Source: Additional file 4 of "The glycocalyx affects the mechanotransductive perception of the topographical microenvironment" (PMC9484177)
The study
The authors ask how the glycocalyx, the sugar coat on the cell surface, and nanoscale surface topography act on adhesion and force transmission in neuron-like PC12 cells. Cells sit on flat zirconia or nanostructured zirconia (15 nm roughness), with their native glycocalyx or after about 2 h in a glycocalyx-digesting enzyme cocktail.

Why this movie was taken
It is one of a set of example videos of actin movement in lamellipodial zones of live cells. The caption and frames do not say which substrate or treatment this one shows. Cells expressed LifeAct-mCherry (labels actin filaments) and were filmed by confocal microscopy. This is not the raw fluorescence but a single-panel map computed by particle image velocimetry: arrows give local flow direction, colour gives speed on a 0-2 µm/min scale (no colour key in the frames; presumably blue slow, red fast). The cell area was segmented by thresholding; black is outside it. Frames are 6 s apart, 0 to 108 s. Scale bar 5 µm.

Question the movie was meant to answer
How fast and in which direction does actin move in this part of the cell, and how does this vary over space and time?

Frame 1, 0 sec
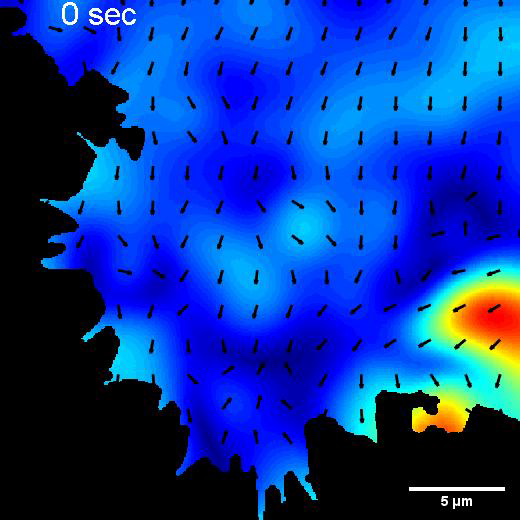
The system is the actin network at the spiky margin of a PC12 cell. In lamellipodia generally, filaments grow at the membrane, and the push of polymerisation plus myosin II pull carries the network rearward. Integrin adhesions can clutch this flow to the substrate, slowing it and turning its force into traction. The study asks how the glycocalyx and nanotopography alter that coupling; the caption does not say which condition this cell is in. LifeAct reports filaments, so the map shows network movement, not assembly or force directly.

At this moment the network is not flowing uniformly inward. In the lobe at the bottom, actin moves from the edge into the cell, as retrograde flow should, but only at about 0.2 µm/min. About 5 µm in, it meets actin coming from the interior, and speed falls to a minimum where the streams converge, possibly a zone of filament compaction or disassembly. Most interior actin drifts at about 0.4 µm/min toward that lower margin; so shared a direction could partly be whole-cell or stage drift.

Two places are much faster. Near the right border, actin moves obliquely toward the lobe at about 1.8 µm/min, perhaps through local contraction, weak clutching or a moving ruffle. Along the lower right margin actin moves outward, against the retrograde direction, and reaches about 1.6 µm/min in a narrow piece of edge. Drift of the interior's size is too slow to account for that; the piece may be protruding or ruffling, or be poorly tracked where it is dim enough to be partly cut off.

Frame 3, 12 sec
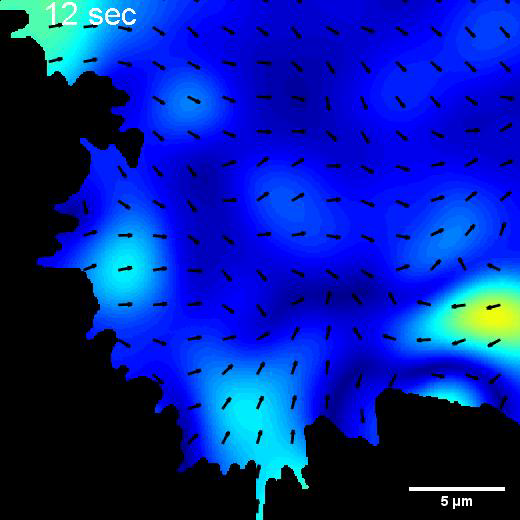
Retrograde flow now shows along most of this margin. Actin at the left edge, which had slid along the border, turns inward, the bottom lobe's inward stream speeds up from about 0.2 to 0.6 µm/min, and the upper-left corner joins in. The interior's shared motion halves in speed and swings away from the lower margin. The outward flow at the lower right margin nearly dies, leaving slow actin and a small strip sliding along the edge, while the piece of edge that moved fastest drops out of view.

The simplest reading is that a whole-cell or stage drift is changing: nearly every region's velocity shifts in the same sense, inward from the left and lower edges, and one common shift of about 0.4 µm/min accounts for most of the change in the field. It explains only about half of what happens in the fast patch near the right border, which slows from 1.8 to about 1.3 µm/min and turns from oblique to nearly straight. A local loss of pull there, and faster edge polymerisation or a looser clutch elsewhere, could supply the rest.

The meeting zone above the lobe moves about 2-3 µm deeper in 12 s, far faster than any actin here flows, so the balance point between streams shifted, rather than a block of filaments travelling. The fast patch stays in place as it weakens, making a travelling ruffle less likely; a local contraction remains possible.

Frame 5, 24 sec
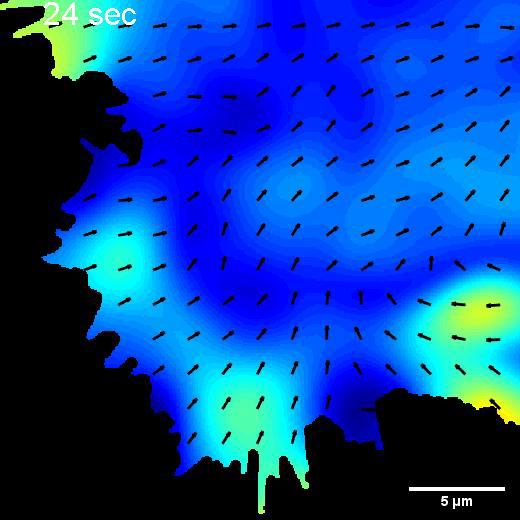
Retrograde flow now spans the margin and continues into a coherent interior stream. Interior actin, which at 12 s still leaned toward the lower edge, swings through roughly 50 degrees to run obliquely away from it, and its speed about doubles to 0.4 µm/min. The lobe's inward flow therefore no longer collides with interior actin above it; the remaining convergence lies against the stream from the right border.

The shared turn probably still includes whole-cell or stage motion, now carried on toward the opposite direction, although a common shift accounts for only about half of this interval's change. Left-edge and lobe actin still move inward relative to the interior, so drift alone does not make the margin's flow.

Drift also cannot explain the lower right margin, where slow, disordered motion becomes inward flow at about 1.2-1.3 µm/min, most of the gain coming after 18 s, when the lobe holds steady. Something local is acting there, perhaps a contraction, edge retraction or adhesion slippage. The lobe's longest filopodium-like spike also shortens, suggesting retraction, although its tip may have dimmed below threshold.

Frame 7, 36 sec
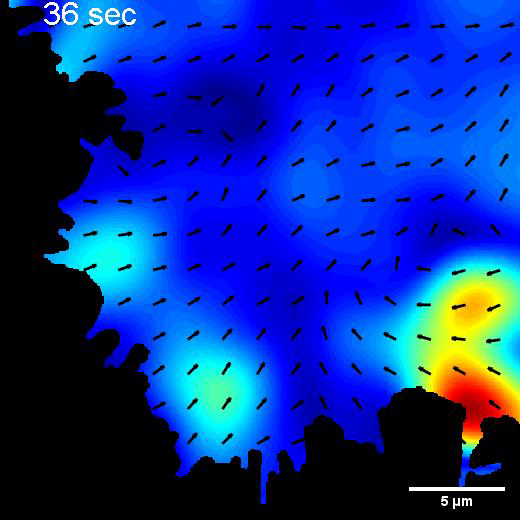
The lower right margin now drives the fastest retrograde flow in the field, reaching about 1.9 µm/min, close to the top of the scale, while the rest of the rim calms. The lobe's outer rim and the upper-left corner slow, the left edge holds steady, and the shared interior motion weakens. Fading drift might add slightly to the right border's leftward flow, but not a gain this large and local. Stronger myosin pull or slipping adhesion clutches are likelier, possibly with faster edge assembly. The outline beside the fast zone stays put to within about 0.1 µm, whereas its inward component of flow would carry actin about 0.2 µm in 12 s. That gives simple edge retraction little support, but a thresholded edge cannot exclude it.

The older fast patch further in speeds up again, from about 1.2 to 1.4 µm/min, so its slowing was temporary. Its stream pushes the meeting line deeper and further left, where filaments probably compact or disassemble.

A branched spike about 3 µm long appears beside the fast zone within 6 s, too fast for ordinary growth. It probably brightened or came into focus; the loss of a shorter lobe spike is equally ambiguous.

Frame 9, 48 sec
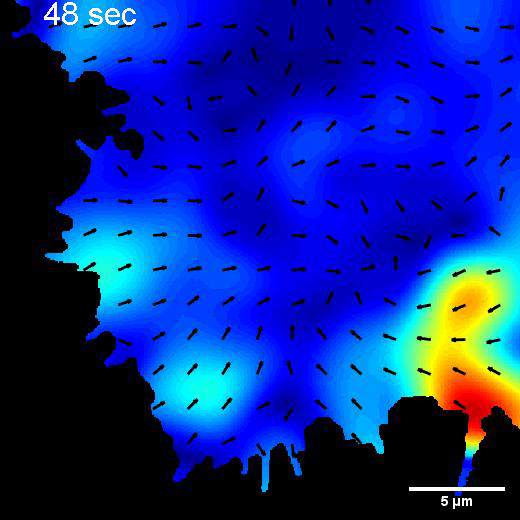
The lower right margin has settled into sustained fast retrograde flow, holding close to the top of the scale in the same place. Edge retraction now looks less likely as its main cause: the outline just to the left creeps outward by about 0.5 µm while actin beneath it moves inward, although the outline beyond the zone recedes slightly. If this thresholded edge is real, new filaments must replace those carried away, with myosin pull or weak clutching probably keeping the network fast.

Inward flow also strengthens along the margin between this zone and the lobe, and the meeting line shifts up to about 2 µm toward the lobe. Meanwhile the lobe slows, and interior actin loses its common heading, with part turning back toward the lower margin. Another swing in drift could explain those changes, but not the faster inward flow beside them.

Actin at the lobe's spike bases now moves outward, yet the longest spike's visible tip recedes, so this is not clear protrusion. The other spike's side branch vanishes within 6 s, favouring a focus or threshold effect.

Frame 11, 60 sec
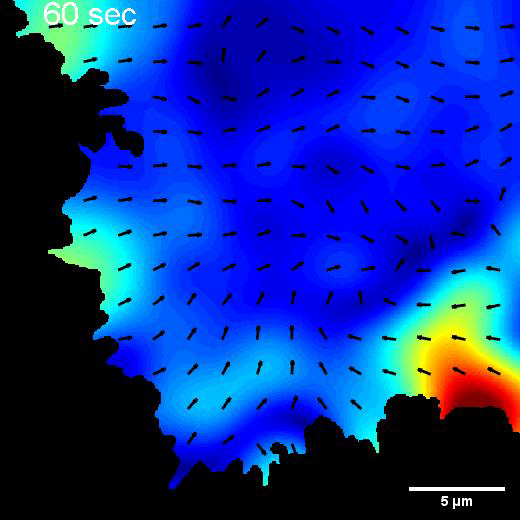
The lower right margin now behaves more like a textbook lamellipodium: actin flows fastest at the edge and loses speed steadily inward. The edge flow climbs to the very top of the scale, where faster speeds would be clipped, while the older fast patch behind it weakens and no longer forms a separate peak. The driving process therefore probably sits at the rim, such as rapid polymerisation with weak clutching; a contraction centred on the older patch now fits less well.

Retrograde flow also strengthens at the left edge and upper-left corner. Interior actin regains a common inward heading from the left, possibly another swing in drift, but its small speed change cannot explain the corner's larger gain. It could account for the slight retreat of the meeting line toward the right border.

The lobe's inward stream broadens, reclaiming some actin that had moved outward, though its spike bases still do. The spike beside the fast zone vanishes within 6 s, again too fast to read as retraction.

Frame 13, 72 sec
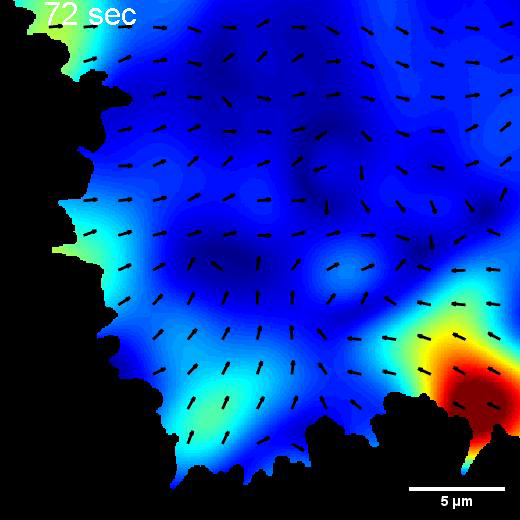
The lobe rebuilds its retrograde stream. On its left side, inward flow rises from about 0.6 to 0.8-0.9 µm/min and reaches the rim, while actin at the spike bases largely stops moving outward. Interior actin just ahead slows and loses its common heading at the same time, so drift alone cannot explain the gain. Faster edge assembly, stronger myosin pull or weaker clutching could. The lobe and left-edge streams both die out in this slow region, a second likely site of filament compaction or disassembly.

The lower right zone sits at the scale's ceiling over a larger area, while the edge between it and the lobe slows, so the drive remains patchy. Just beside the zone, toward the right border, the outline advances by about 0.6-0.8 µm while actin beneath it flows inward. If that thresholded edge is real, assembly there outpaces the flow, which favours rapid polymerisation at the rim over retraction; a rise in brightness or focus could mimic it. A spike reappears nearby within 6 s, probably for that kind of reason, and its actin slows sharply toward the tip. The fastest flow therefore lies at the spike's base; my earlier rim-peaked profile may partly reflect where the mask cut the cell, so local contraction stays possible.

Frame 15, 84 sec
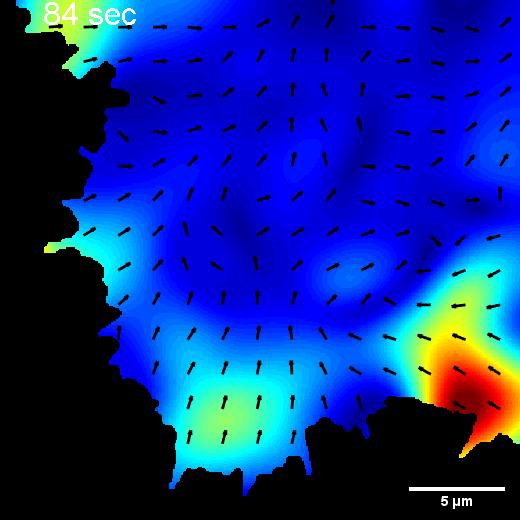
The lobe's retrograde stream now spans its whole base. On its right side, where actin had been slow or moving outward, actin moves inward, first weakly and then at about 0.7 µm/min. The peak also rises slightly, to about 0.9 µm/min. Central interior actin gains a similar heading, but its speed changes little and the upper left margin does not join in, so shared drift cannot explain the lobe's gain. Recruitment of neighbouring rim to faster assembly, myosin pull or weaker clutching is likelier.

The slow sink ahead of the lobe moves about 1.5 µm deeper as the stream strengthens, so it is not a fixed site. The lobe stream still loses most of its speed inward, and compaction or disassembly is probably spread along its path.

The lower right zone eases slightly but stays near the top of the scale, with slow rim still separating it from the lobe. Beside it, toward the right border, the outline creeps outward again, by roughly 0.3 µm on average, against the inward flow; assembly at that rim probably still exceeds what is carried away. Its spike's visible tip recedes about 1 µm, more than flow at 2 µm/min could carry it, so focus or thresholding probably contributes.

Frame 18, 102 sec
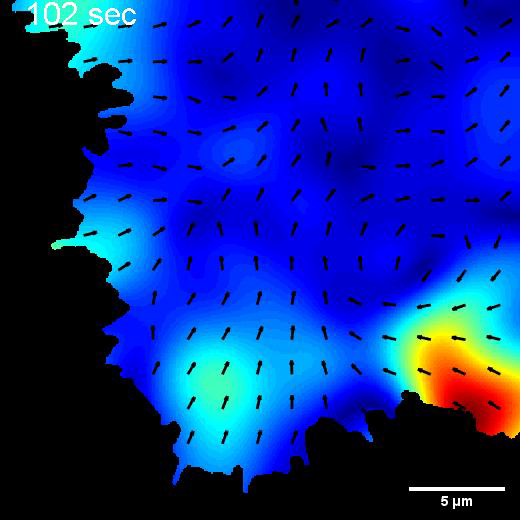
The lobe's retrograde stream weakens at the rim while its fastest flow shifts about 1.5-2 µm deeper. Actin there moves near 1 µm/min and would travel only about 0.3 µm in 18 s, so the site of fastest flow shifts rather than one block of filaments. Slower edge assembly or firmer clutching near the rim, with continuing myosin pull behind it, would fit. The right side of the base slows again, so the recruitment I described was brief.

Ahead of the lobe, actin that had diverged sideways lines up with its stream, and slow inward flow reaches further into the cell. Meanwhile the upper-left corner slows as the margin just below it speeds up; such opposite changes point to local control rather than drift.

The lower right rim stays near the top of the scale, but its inner tail slows and turns toward the lower margin. That again favours a drive near the edge. Its spike disappears within 6 s, too abruptly to call retraction.

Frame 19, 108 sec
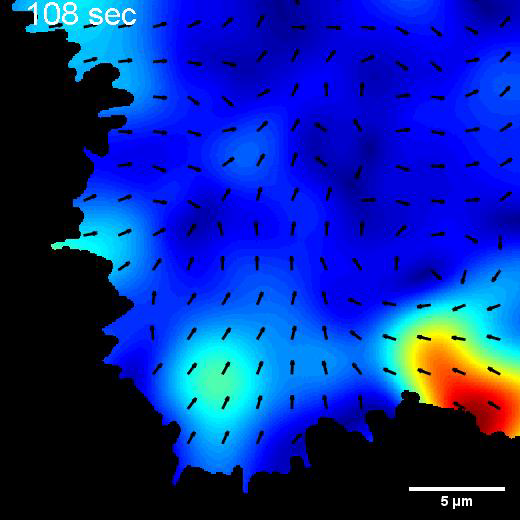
The margin largely holds its pattern over these last 6 s. The lower right rim stays near the top of the scale, and the lobe's fastest flow remains near 0.9 µm/min at the same depth, so its inward shift has paused. The upper-left corner, the lobe's outer rim and the inner tail of the lower right stream each slow by about 0.1 µm/min, whereas the left edge does not, so drift is an unlikely cause. So short a hold says little about persistence: velocity maps of this type have been smoothed over about 1 µm and 25 s in other cells [PMC4398973], and here, too, successive maps change smoothly as if averaged over several frames.

Deep in the interior, ahead of the lobe's stream, neighbouring patches of actin now point in different directions, and one reverses. They are almost stationary, near 0.1 µm/min, so small displacements or tracking noise can swing the arrows; this need not be a new flow.

Across the movie, the edge drives mostly inward flow that fades toward a slow interior, with neighbouring rim regions differing severalfold in speed. The edges differ too: beside the fast zone the outline moved out about 1 µm after 60 s, while the left outline receded about 1 µm over the last minute, at a rate like its actin's. Rim assembly may therefore feed the first, and retraction contribute to the second. Speed alone cannot separate polymerisation, myosin pull and clutching or show the effect of glycocalyx or topography.

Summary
In lamellipodia generally, actin assembles at the membrane, myosin II helps pull the network rearward, and adhesions can clutch it to the substrate, slowing it and producing traction. This map shows only the movement. At 0 s, most interior actin headed toward the lower margin at about 0.4 µm/min, and actin at the lower right edge moved outward, up to about 1.6 µm/min. By 24 s the interior heading had swung to point obliquely away from that margin and the margin flowed mostly inward. One common velocity shift accounts for most of the change in the first 12 s and about half of the next, so cell or stage drift probably contributed; later changes are mainly local.

After 18 s the lower right rim accelerated. It reached about 1.9 µm/min by 36 s and stayed at or near the top of the scale to 108 s, while from 60 to 84 s the outline beside it advanced about 1 µm. The lobe flowed at about 0.75-0.9 µm/min at 24 s, weakened by 60 s, recovered by 84 s, and by 108 s its fastest flow lay deeper. The left edge kept a moderate inward flow as its outline receded about 1 µm over the last minute; the upper-left corner slowed at the end. Interior actin stayed slow, with shifting headings. Neighbouring rim regions therefore seem to regulate flow separately, through some unseen mix of polymerisation, myosin pull, clutching and, at the left, perhaps retraction.

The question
Partly answered. Actin moves mainly inward from the margin after 24 s. Reading the colours on the stated 0-2 scale gives about 0.15-0.4 µm/min in the interior, 0.5-1.1 in active left-edge and lobe regions, and 1.7-2 at the lower right rim from 30 s, reaching the scale's ceiling around 60-84 s, where faster flow would be hidden. The frames at 60, 84 and 108 s show this spatial pattern best. Comparing 24, 60 and 84 s shows the lobe's variation, and 0 against 24 s shows the whole-field change of direction. Interior actin moves only some 15-40 nm between frames, so its headings are fragile, and the maps appear smoothed over several frames, so events faster than about 20 s are blurred. The missing colour key, possible drift and the thresholded edge also limit precision. One cell of unstated condition cannot show an effect of glycocalyx or topography.

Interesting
1. The lower right rim stays fast for over a minute beside slow rim, and its neighbouring edge advances during part of that time. Rapid assembly, with weak clutching or strong myosin pull, would fit; simple retraction would not. I am confident of the persistence, less of the advance, and not of the cause. In other spreading cells, new adhesions locally turn fast flow into slow flow, and blocking contractility slows the inner but not the outer flow [PMC2535565]. Imaging paxillin with LifeAct plus traction microscopy, then inhibiting myosin II or Arp2/3, would separate these.

2. The lobe's flow rises, falls and rises again about 60 s apart, longer than the apparent smoothing. Adhesions that are loaded by the flow and then break [reviewed for growth cones in PMC4493769] could give such swings. Confidence is low: there are only two peaks, and drift may have contributed to the first. Drift-corrected movies lasting several minutes, on substrates of different adhesiveness, would test for recurrence.

3. Actin from the right border meets slower interior actin along a shifting line from 24 to 108 s. Filaments must compact, disassemble or leave the focal plane there. I am fairly confident of the convergence, not its fate. Speckle microscopy with z-stacks, with and without cofilin depletion, could distinguish these.

